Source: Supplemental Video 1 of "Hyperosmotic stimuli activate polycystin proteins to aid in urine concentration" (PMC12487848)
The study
The authors ask whether polycystin-1 and polycystin-2 (PC2), the proteins mutated in autosomal dominant polycystic kidney disease, take part in how kidney collecting duct cells respond to osmolality. They use mice, cultured cells and human tissue.

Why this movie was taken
It compares tubules in kidney slices from control mice (labelled WT, left) and mice with PC2 deleted in renal epithelial cells by doxycycline induction, before cysts form (PC2 KO, right). A title card, 'Isolated renal tubules', comes first. In the paper, these tubules express Salsa6f (GCaMP6f plus tdTomato), a cytosolic calcium sensor; some slices in the study were loaded with Fluo-4 instead. The image is in false colour, presumably blue for low and yellow to red or white for high signal. The bath is switched from 250 to 400 mOsm with NaCl; labels in the frames give the osmolality. The printed clock reads 78.54 in the last frame, with no unit shown (probably seconds). A scale bar is drawn without a length. The panels differ in brightness and noise.

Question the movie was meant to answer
How does the calcium signal in tubules of each genotype behave when the osmolality of the bath is changed?

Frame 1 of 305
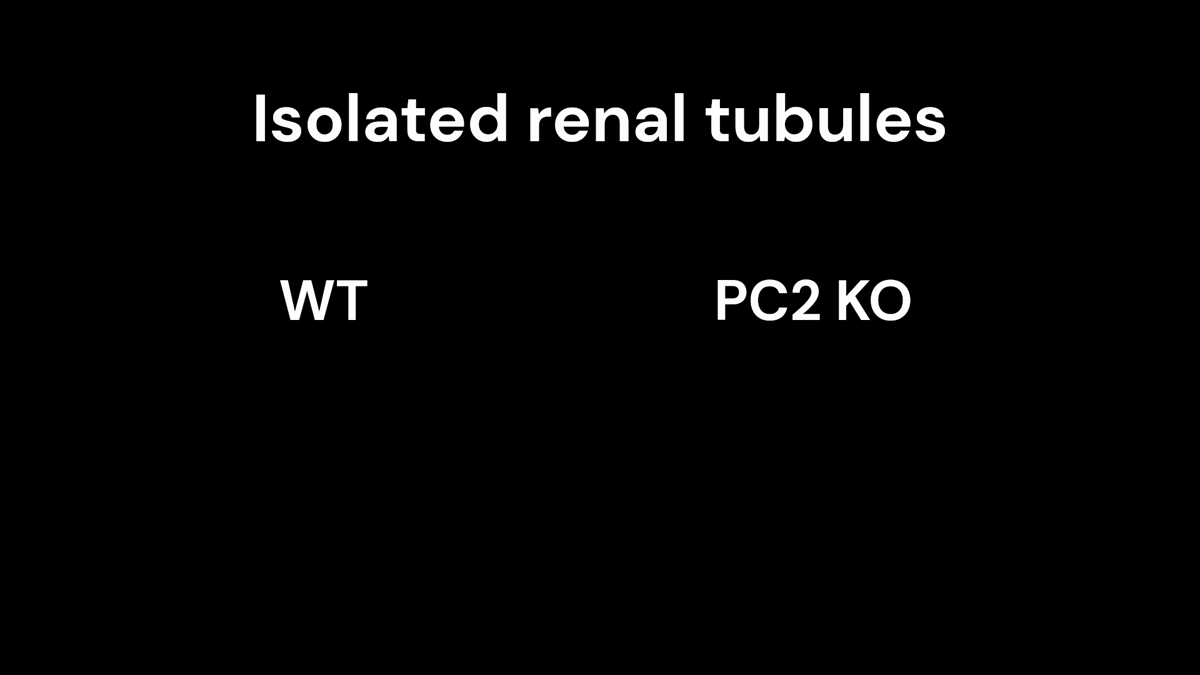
The collecting duct is the last stretch of the renal tubule, a single-layered epithelial tube in which principal cells reabsorb water and sodium and intercalated cells handle acid and base. Because it runs through the salty medulla, its cells normally meet wide swings in osmolality. When the bath becomes hypertonic, water leaves the cells and they shrink; in other work, they then restore volume by ion uptake and, over hours, accumulate organic osmolytes through transcription factors such as NFAT5 (PMC9700710).

Cytosolic calcium could be an early signal in that response. PC2 is a cation channel of the TRP family, found in primary cilia and the endoplasmic reticulum, and it works with polycystin-1. How much calcium it carries itself is disputed: in collecting duct cilia it conducted mainly potassium and sodium (PMC5812715), while PC2 in the ER shapes calcium stores (PMC6497644). The step from 250 to 400 mOsm with NaCl asks whether tubule cells need PC2 for their calcium response. Salsa6f would report a rise as brighter GCaMP6f, although shrinkage alone could also concentrate the sensor. Deleting PC2 before cysts form helps separate loss of the channel from later cystic damage.

The tubules' state cannot be judged yet: this frame is only the title card naming WT and PC2 KO, so resting calcium in each genotype still has to be established.

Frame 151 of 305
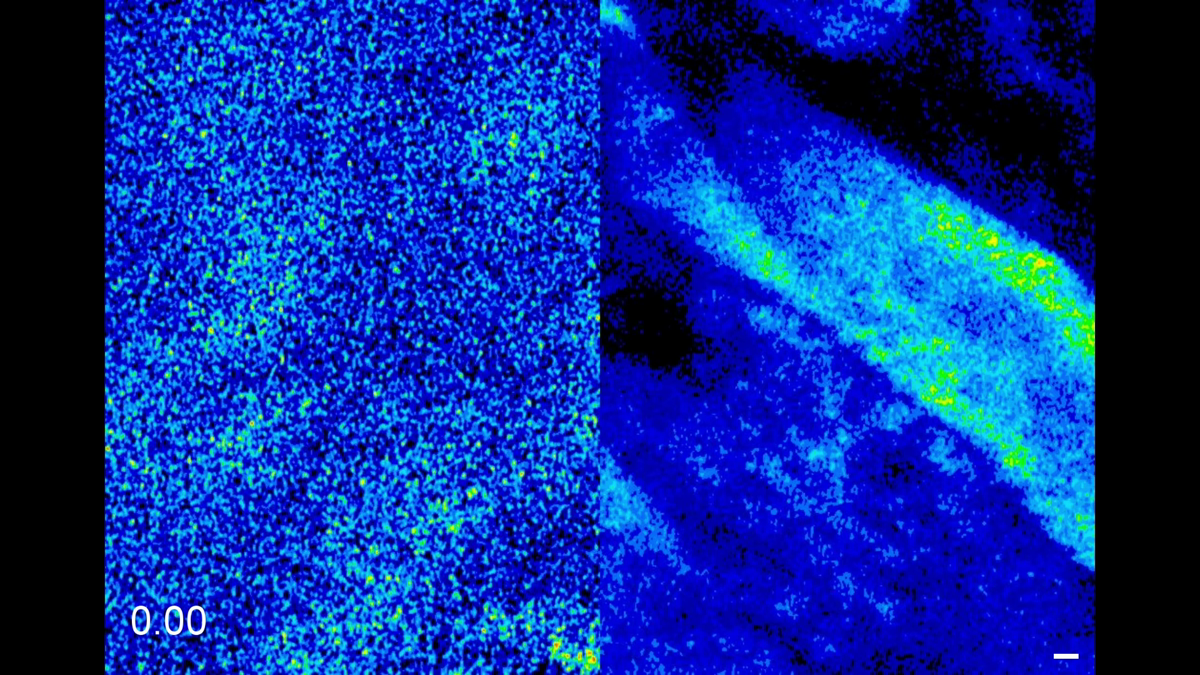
The tubule cells are at the start of the recording, clock 0.00, presumably still in the 250 mOsm bath, although no osmolality label is shown yet. This is therefore a starting state, not a response.

In the PC2 KO slice, one tubule keeps an ordered epithelium. Its two walls carry more sensor signal than the centre, as expected if the cytosol of the lining cells surrounds a lumen, and nothing here looks like a cyst. Signal varies along the walls and is low in the surrounding tissue, which could reflect resting calcium, sensor expression or how the optical plane cuts each cell.

The WT tubules give only faint, broad patches close to the noise. Resting cytosolic calcium is typically around 100 nM, where GCaMP6f is dim, so this fits quiet cells, but weak expression or depth would look the same. The stronger KO signal therefore does not show higher resting calcium; each tubule must be judged against its own baseline.

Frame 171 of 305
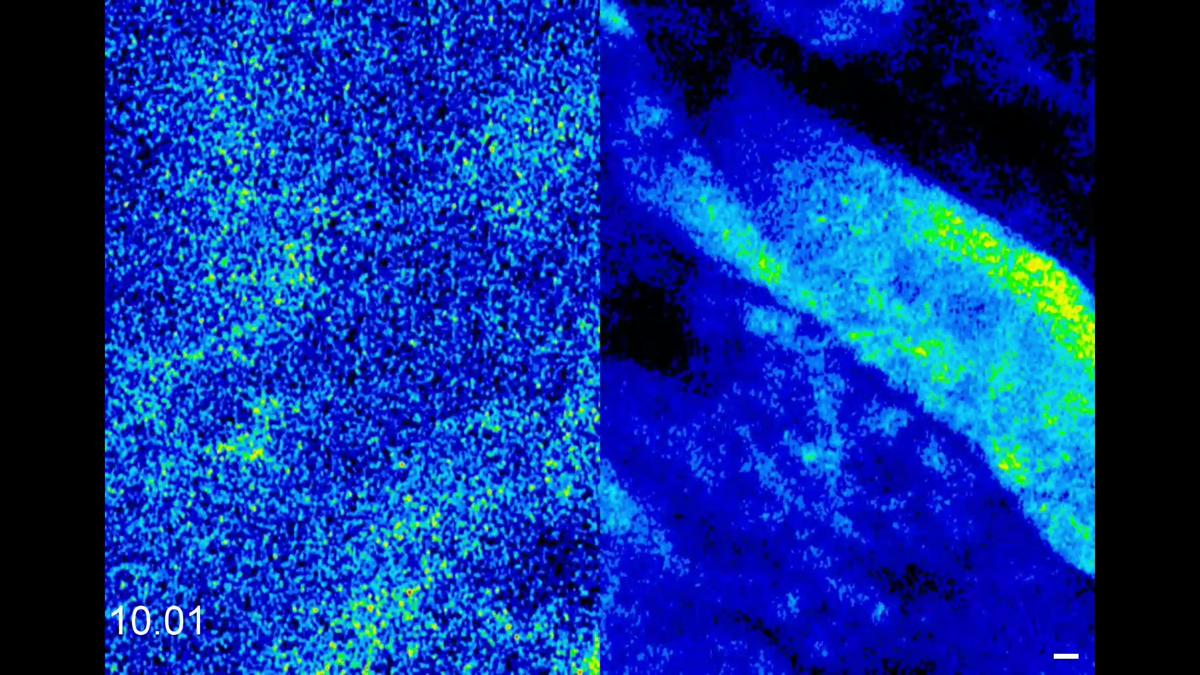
The tubule cells of both genotypes show no epithelium-wide calcium transient by 10.01 on the clock. No osmolality label has appeared, so this is probably still the 250 mOsm bath.

The WT tubules stand out slightly better from the tissue between them, as faint curved and diagonal bands. That could be a small calcium rise, but the whole slice is already sliding sideways, by about a tenth of a tubule width, and a bright patch at one edge fades, so a slow shift of the slice through the optical plane explains it as well.

In the PC2 KO tubule, one wall segment near the edge of the field brightens by roughly 40% on the display scale within the first six clock units and then holds steady, while a patch on the opposite wall brightens, then dims. Such changes, out of step between walls and arising without an osmotic cue, fit movement through the optical plane or local fluctuations in a few cells better than a response shared by the epithelium. They set a high bar: a local wall change of this size later on cannot by itself count as an answer to osmolality.

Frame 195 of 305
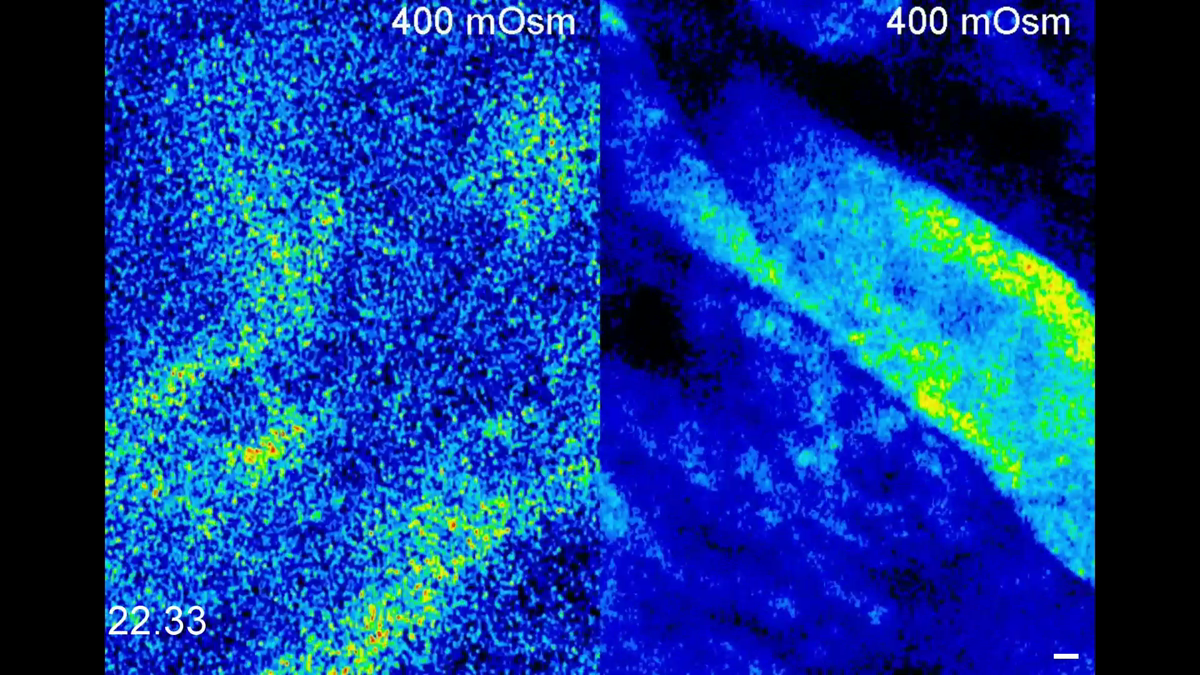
WT tubule cells show a growing calcium-sensor signal as the bath turns hypertonic. The 400 mOsm label first appears at 11.55 on the clock, and by 22.33 several WT tubules have brightened by roughly 40 to 50% over their start on the display scale, with the strongest signal in scattered patches. Their slow brightening starts a few clock units before the label, then runs about two to three times faster after it. That acceleration, shared by separate tubules, suggests a real calcium rise. The slice keeps sliding, however, and thin processes between tubules come into view, so some of the gain probably comes from tubules entering the optical plane.

The PC2 KO epithelium changes less. A patch on one wall brightens between about 10 and 14, partly just regaining the signal it lost before the label, and then climbs slowly. The opposite wall gains a little along part of its length, while its segment near the field edge, which brightened earlier, stays level. Most of the tubule stays near baseline, with no comparable epithelium-wide rise.

Water loss could concentrate the sensor up to about 1.6-fold, but should do so in both genotypes if the solution reaches them equally. The difference fits a response that needs PC2 for calcium entry, store release or control of other channels, but these frames cannot identify the source, and the panels' unequal brightness limits comparison.

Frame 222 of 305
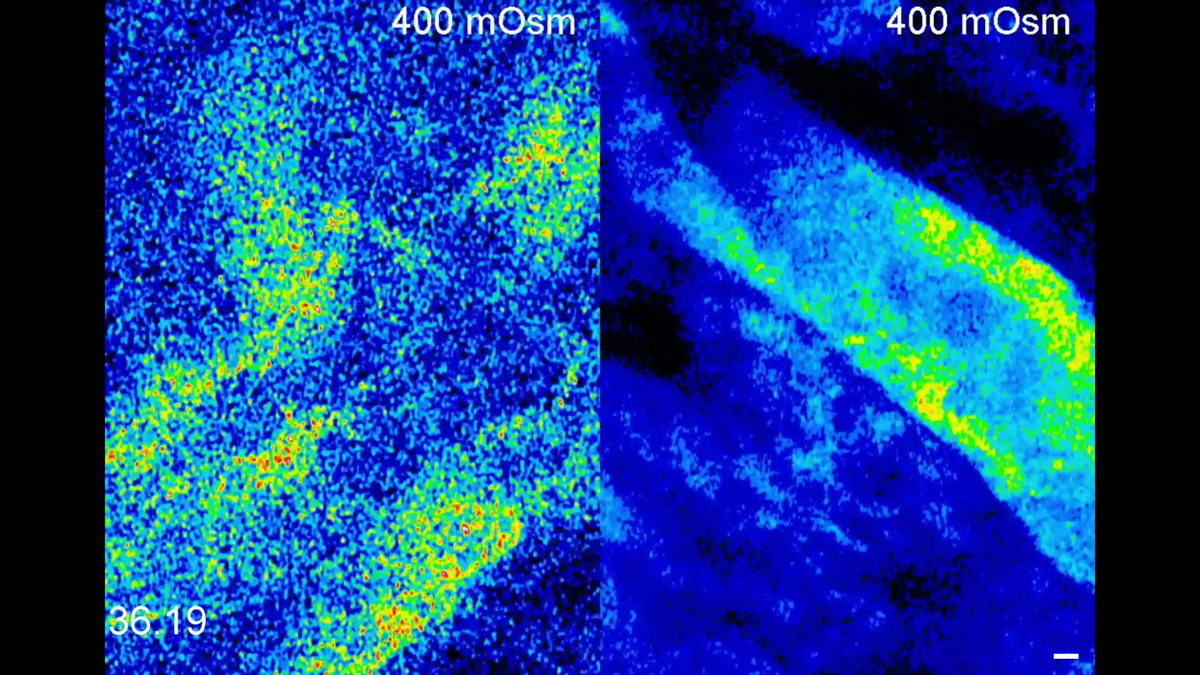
WT tubule cells keep raising their calcium signal: between 22.33 and 36.19 most tubules climb faster than before, to about twice their starting level on the display scale, while the tissue between them stays dim. The upper limb of the curved tubule lags well behind its lower stretch. No spike, oscillation or travelling wave is evident, and noise hides single cells. If the ramp is mostly calcium, entry or release keeps outpacing pumping by PMCA and SERCA, though slow solution exchange could also set the pace.

The PC2 KO epithelium holds nearly steady. Its brighter wall segments persist without spreading, and the small redistribution along them is within drift. The earlier local rise has therefore not grown into a tubule-wide response.

The WT tubules in general become more sharply outlined, the one with the rounded end most clearly, and the slice goes on sliding. Movement through the optical plane could therefore brighten several tubules in parallel, so their shared rise does not by itself prove calcium. A calcium rise remains the likelier main cause, given the acceleration after the switch, but its true size cannot be read from this signal.

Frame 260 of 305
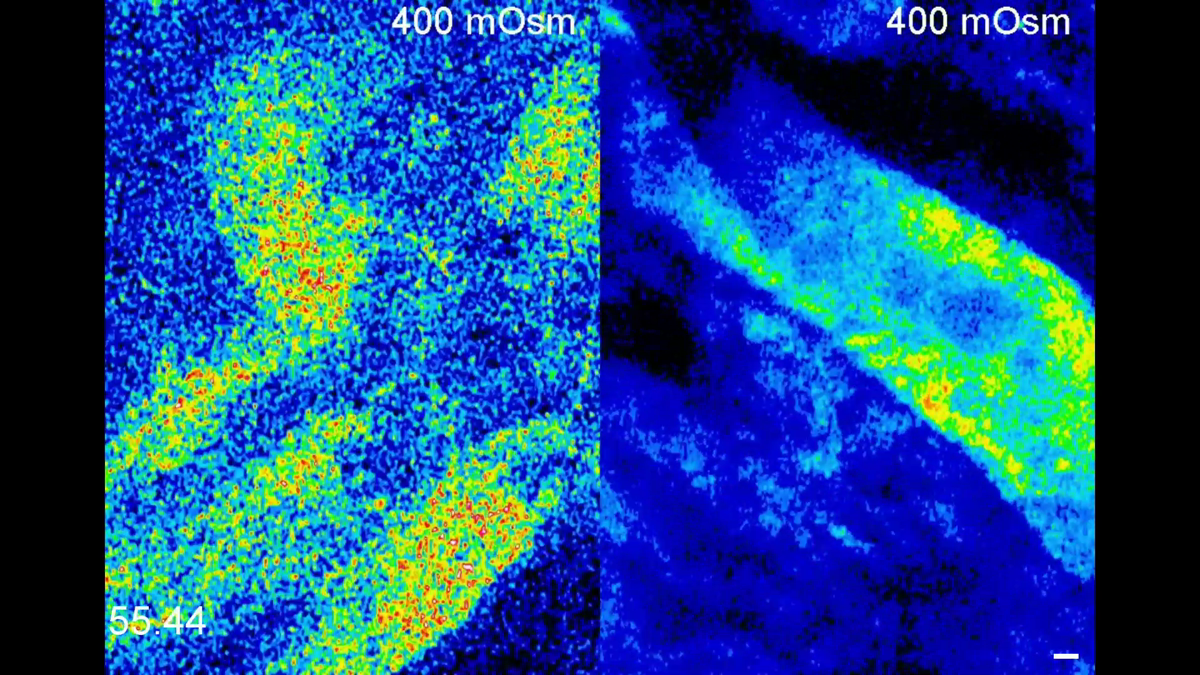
WT tubule cells are still raising their calcium signal at 55.44, about 44 clock units after the 400 mOsm label appeared, with no clear fall-back yet. The rise is uneven. The rounded tubule and the curved tubule climb most, and in the curved one the lagging upper limb now gains as fast as its lower stretch. The tubule between them and the one at the field edge gain about half as much. This could reflect different tubule segments, cell types, depth or access to the new solution.

Cell shrinkage cannot be judged from tubule width. The upper limb of the curved tubule even looks broader and sharper while thin processes between the tubules fade, as expected if the slice is moving through the optical plane. That movement probably adds to the brightening, and sensor concentration by shrinkage may too. Continued calcium entry or store release is still a good explanation for the rest; the tdTomato ratio, designed to correct for movement (PMC5747524), would separate these.

The PC2 KO epithelium shows only a small net gain: one wall and the cells beside it brighten, while the opposite wall gains in one part and dims in another. It remains weakly changing rather than silent, consistent with, but not proof of, a PC2-dependent sustained phase.

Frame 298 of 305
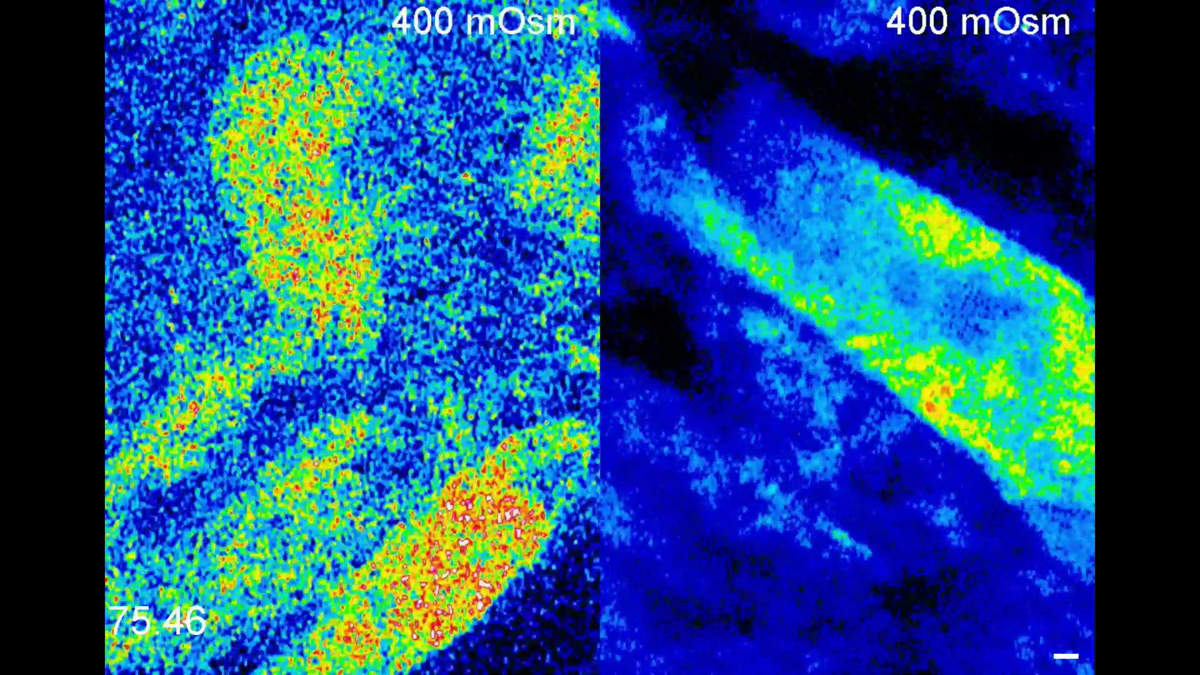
WT tubule cells are now diverging: at 75.46, about 64 clock units after the 400 mOsm label appeared, the rounded tubule and the upper limb of the curved tubule still raise their calcium signal, while the other stretches level off from about 60. In the rounded tubule the strongest signal spreads and approaches the top of the scale. The curved tubule's lower stretch, which led earlier, stops climbing as its upper limb catches up. The tubule between them and the one at the field edge hold a plateau. Such a plateau is what cells would show if PMCA and SERCA pumping had come to balance calcium supply, but the slice keeps drifting sideways and the upper curved limb still widens, so a changing optical plane can shape these differences too. No tubule clearly returns to baseline.

The PC2 KO epithelium stays almost unchanged, with a slight gain through the brighter side of the tubule and a slight loss in part of the opposite wall. A response delayed by only a few tens of clock units therefore becomes less likely; a later one is not excluded. The contrast supports a PC2 requirement for the sustained rise, but it rests on essentially one KO tubule, and the channel's location remains unresolved.

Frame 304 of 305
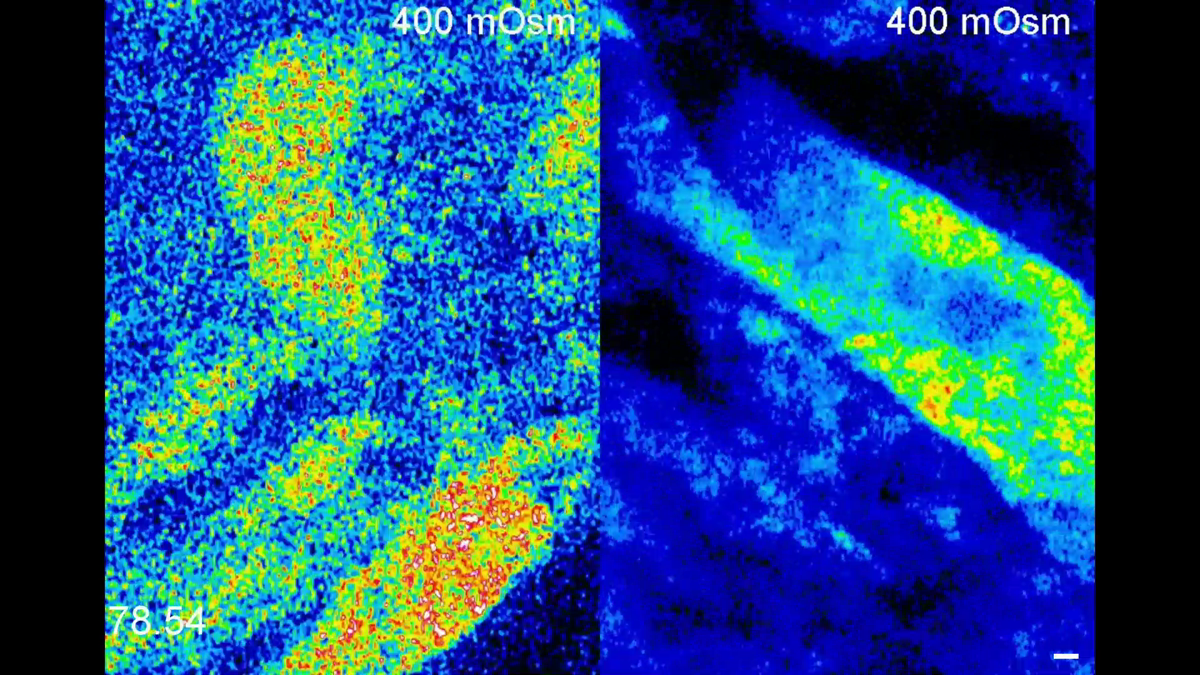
WT tubule cells are holding their calcium signal high as the recording ends at 78.54, about 67 clock units after the 400 mOsm label appeared. Nothing changes clearly in the last three clock units. The rounded tubule stays near the top of the display scale, where about a tenth of its area is close to saturation, so any further rise could be partly hidden. The curved tubule and its neighbour keep their levels. With no return toward baseline, calcium supply may still match or exceed clearance, although the movement of the slice leaves the true calcium level uncertain.

The PC2 KO epithelium does not visibly change: its wall segments keep the weak, local signal they had before. Over the whole movie, the WT tubules' signal rises roughly two- to threefold on the display scale, whereas the brightest KO walls gain about half, part of it before the label. That fits a response needing PC2 to carry calcium, release it from stores or enable other channels; calcium-free bath or store depletion would help separate these. The KO gain is also no larger than sensor concentration by shrinkage could give. Whether the WT signal later falls, or helps the cells adapt, lies beyond this recording.

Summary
Collecting duct cells meet changing salt concentrations, and cytosolic calcium may be an early signal when hypertonicity draws water out of them. PC2, a cation channel of cilia and ER, could supply that calcium, release it from stores or enable other channels; in collecting duct cilia it carried little calcium itself (PMC5812715).

Before the switch neither genotype shows an epithelium-wide rise, although one KO wall segment brightens by about 40% in the first six clock units. The 400 mOsm label first appears at 11.55. WT tubules, already brightening slightly, then climb two to three times faster, and by 36.19 most have about doubled on the display scale. At 55.44 the rise is uneven: the rounded and curved tubules climb most, their neighbours about half as much. After about 60 several stretches level off, while the rounded tubule and the upper limb of the curved one keep rising. None clearly returns to baseline by 78.54. The PC2 KO walls gain about half over the whole movie, part of it before the label, and most of the tubule stays level.

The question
The movie answers this partly. After the switch to 400 mOsm, WT tubules show a slow rise of the calcium signal to two to three times its start, whereas the PC2 KO tubule shows a weak, local one. Frame 171 gives the starting state; frames 222, 260 and 304 show the divergence. This supports a PC2 requirement for the full response.

It does not prove one. The WT slice slides by about half a tubule width while its tubules sharpen and thin processes come and go, so part of the brightening is probably tissue entering the optical plane; this began before the label. The KO slice moves far less, so motion is not matched between genotypes. The KO evidence is essentially one tubule, the panels differ in brightness and noise, solution delivery is unmeasured and no tdTomato ratio is shown. The study's companion movie of IMCD3 cells, which hardly move, supports the difference: a bright control cell rises about 90 clock units after the label, peaks, falls back and rises again, while KO cells only dim slowly. It also warns that the tubule recording may be too short to tell a sustained rise from the first part of a transient. The movie cannot separate entry from store release, or test the return to 250 mOsm.

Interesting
1. WT tubules respond unequally: the rounded one reaches about 0.7 of the display scale, its neighbour about 0.45 (frames 260 and 304). They could differ in segment, principal-cell content, depth or solution access. The difference is clear; its cause is not. Tests: AQP2 and V-ATPase staining after imaging, with a perfusion dye.

2. In the curved WT tubule, the upper limb lags the lower stretch at frame 222 and catches up by frame 304, when the lower stretch has levelled off. Cells may be recruited in sequence, perhaps through gap junctions or ATP, but the limb also widens and sharpens, so a shifting optical plane is at least as likely. Confidence in recruitment is low. Tests: motion-corrected ratio imaging at single-cell resolution, with gap-junction blockers or apyrase.

3. The KO walls gain signal locally, in one segment before the label and in another partly as recovery from a dip just before it (frames 151 to 195). This could reflect focus, spontaneous activity, cells that escaped deletion, a PC2-independent pathway or sensor concentration by shrinkage. Confidence is high that the gain exists and low about its cause. Tests: PC2 staining of the same cells, calcium-free bath, tdTomato ratio and cell-volume measurement.

